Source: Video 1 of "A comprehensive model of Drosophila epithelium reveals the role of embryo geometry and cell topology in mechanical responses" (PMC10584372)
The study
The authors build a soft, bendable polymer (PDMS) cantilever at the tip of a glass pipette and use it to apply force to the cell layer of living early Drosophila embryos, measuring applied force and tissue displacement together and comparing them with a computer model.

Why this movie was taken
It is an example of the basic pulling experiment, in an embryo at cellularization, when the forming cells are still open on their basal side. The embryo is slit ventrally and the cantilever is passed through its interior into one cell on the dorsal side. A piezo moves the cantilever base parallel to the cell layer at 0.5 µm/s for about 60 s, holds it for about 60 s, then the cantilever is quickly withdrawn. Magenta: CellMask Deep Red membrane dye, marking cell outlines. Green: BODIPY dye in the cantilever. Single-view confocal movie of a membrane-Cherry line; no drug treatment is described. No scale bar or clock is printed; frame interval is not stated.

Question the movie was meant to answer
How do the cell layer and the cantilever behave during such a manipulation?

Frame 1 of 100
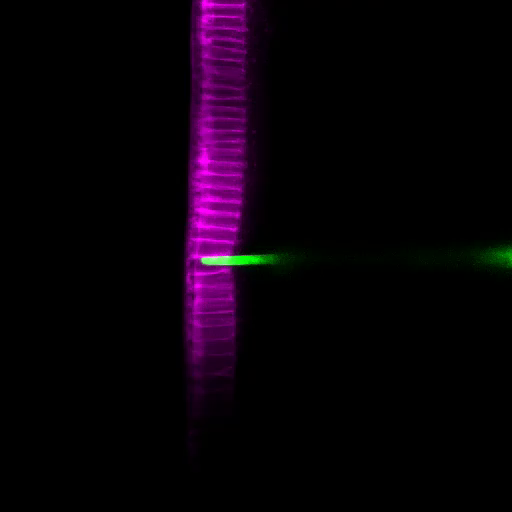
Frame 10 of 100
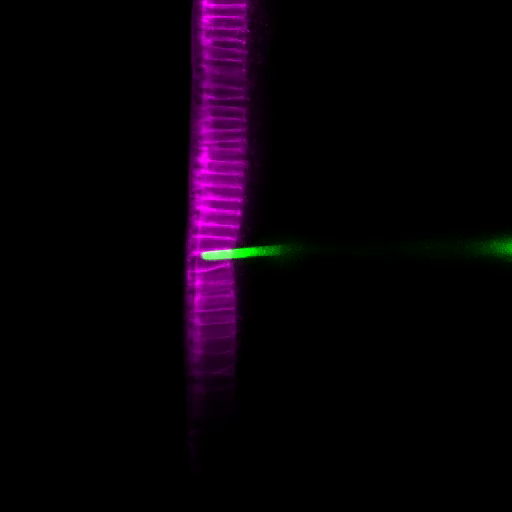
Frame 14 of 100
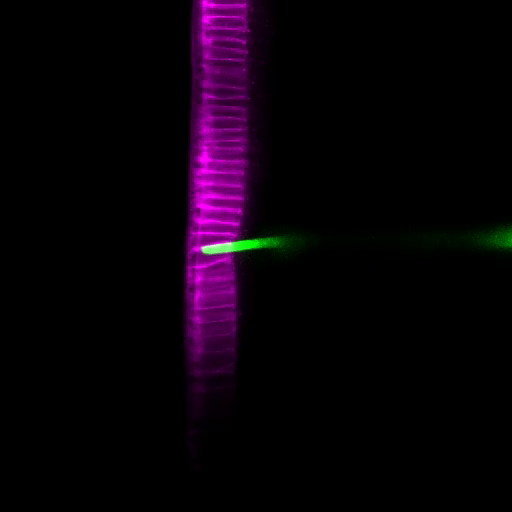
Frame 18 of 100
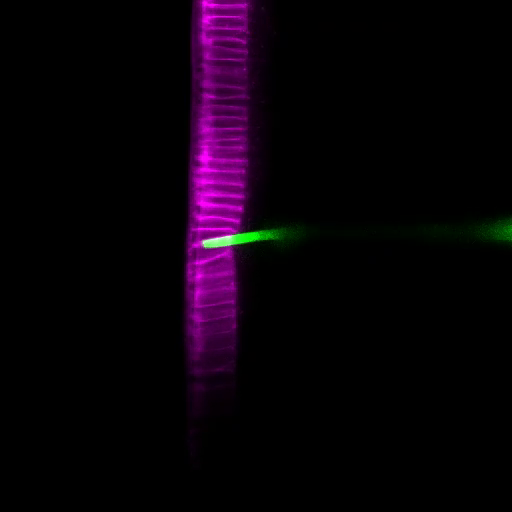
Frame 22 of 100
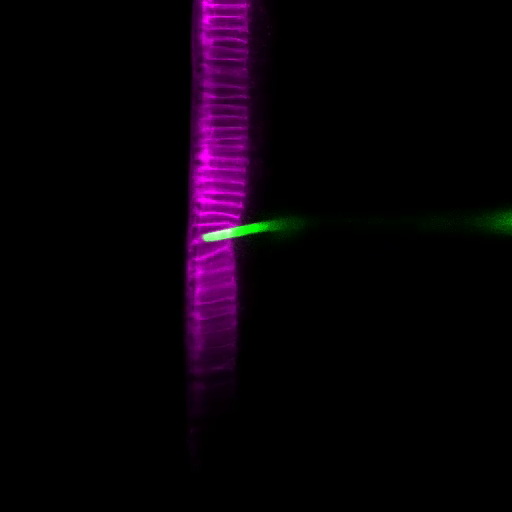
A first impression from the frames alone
The missing recovery behind the probe may partly be the probed cell closing up, because the starting state was already wedged open. Seen: in frame 1 the probe occupies a visibly wide gap between the leading and trailing furrows. By frames 97-100 these two furrows lie closer together, the cells behind remain displaced forward, and cells ahead are almost back. Inference: removing an object that held one cell open should draw the two flanks toward each other, which would appear as residual forward displacement behind and as extra return ahead. The notes' front-back recovery asymmetry could then be partly a reference-state effect instead of lasting strain on the stretched side. This matters for any viscoelastic fit that takes frame 1 as stress-free.

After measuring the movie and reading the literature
Probed cell's closing barely explains tissue's missing recovery
The poked fly-embryo cell does end up a little narrower, but in both cantilever movies the tissue on both sides of it stays shifted in the pulling direction by more than that closing could cause, and a movie in which the pulled object is never removed also shows incomplete return.

The decisive test, inserting and withdrawing the probe without pulling, is not among the supplied movies. What follows bounds the proposed effect rather than excluding it.

The proposal: in frame 1 a probe already holds one cell open, so when it leaves, the flanks fall inward, carrying cells behind forward and cells ahead backward. That would mimic missing recovery behind the probe.

The narrowing is real at 4 of 4 depths. The probed cell goes from 16-17 px to 12.4, 13.2, 13.7 and 15.4 px from apical to deeper, and slightly widens near its basal edge. The 7-9 px probe sits in a 16-17 px cell whose neighbours ahead are already 14-15 px, so it is only moderately enlarged.

The second half of the observation fails at 4 of 4 depths. The edge in front of the probe ends 9-10 px forward of its start, and the edge behind 11-13.5 px forward. Closing predicts opposite directions; both move the same way. Their shared shift is about 11 px and the closing component 0.3-2.3 px per side, about 3 px at the most apical strip. The trailing residual is about twice to four times the width lost, and more deeper. In Video 2, the one other cantilever movie, both neighbours also stay forward (6.8 and 7.9 px) with a gap loss of 1.1 px.

A partial natural control exists. In Video 4 a magnetic droplet pulls the tissue and never leaves. When force stops, 39% of its displacement remains (19.9 of 50.8 px) with no withdrawal. Figure 7 shows the same in all nine plotted droplets. Incomplete return therefore does not require a cell to close.

Against this reading: as a fraction of loading, cells behind retain more than cells ahead (0.17-0.40 versus 0.05-0.19), so the asymmetry is real. In the two most apical strips its size beside the probe, 3-5 px, is close to the width lost, as closing would predict. But it disappears at the third pair and returns at the fifth, which a local closing would not produce. Closing may contribute to the apical asymmetry without causing most of the residual.

The paper already says recovery is large but incomplete, 85-100%, and magnetic-bead pulling in the early embryo needed a slow viscous element for the same reason. Seen: closing is too small and has the wrong sign ahead, in one movie with one repeat. Untested: what keeps the tissue from returning, and the exact size of the small correction. The finding is mostly ordinary incomplete relaxation.

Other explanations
1. Reference-state effect (cell held open, then closing). For: narrowing in 4 of 4 depths; apical front-back difference beside the probe matches the loss. Against: wrong sign ahead in 4 of 4 depths; trailing residual 2.3 times the loss (apical strip), 2.9 and 3.6 times (next two), 4 times (mid-depth), more deeper; no basal loss; Video 2 gap loss only 1.1-2.0 px; residual occurs without withdrawal. Main cause 4%; minor contributor about 45%.
2. Truncated observation only. For: 0.7-3.3 px of motion in the last 10 frames. Against: mid-depth asymptotes from -5 to -11 px for the near furrows; Video 2 still -4.7/-6.7 at frame 191. Sole cause 6%.
3. Whole-embryo drift. For: Video 2 top nuclei move up to 6 px backward late on, so its frame-191 values are less clean. Against: in Video 1 far-ahead furrows shift within about 1 px and residual peaks at the probe. 3%.
4. Furrow misidentification. For: furrows crowd onto the probe by frame 63. Against: same count, smooth 4-7 px jump away from the probe. 2%.

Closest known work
PMC10584372 (source, passages and figures opened): same movie and incomplete recovery; does not split recovery by side or consider probe occupancy. PMC6509404 (passages opened): magnetic bead pulling in the early Drosophila embryo; added a long-time viscous element (about 100 s) to account for incomplete bead relaxation after force. Same: incomplete recovery in this tissue. Differs: bead, not a withdrawn cantilever. Left as new: only the split into a shared shift and a small closing component, in one movie with one repeat. The 2017 ferrofluid paper cited by the source was searched for and not found; a search on probe insertion and reference state found nothing matching.

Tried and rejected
One-to-one peak matching of frames 1 and 100 replaced by two-way tracking because furrows crowd onto the probe by frame 63. Tracks of faint furrows at 340-355 and probe-edge peaks (263) discarded. Automatic forward nuclear tracks in Video 2 swapped near the probe; order and landmark peaks used instead. My earlier statement that the front-back difference is slight beside the probe and clearer farther out was withdrawn: it held at mid-depth but not apically. Time and micrometres not used: no scale bar, and frame spacing looks uneven (about 40 frames loading, 17 holding, each nominally 60 s).

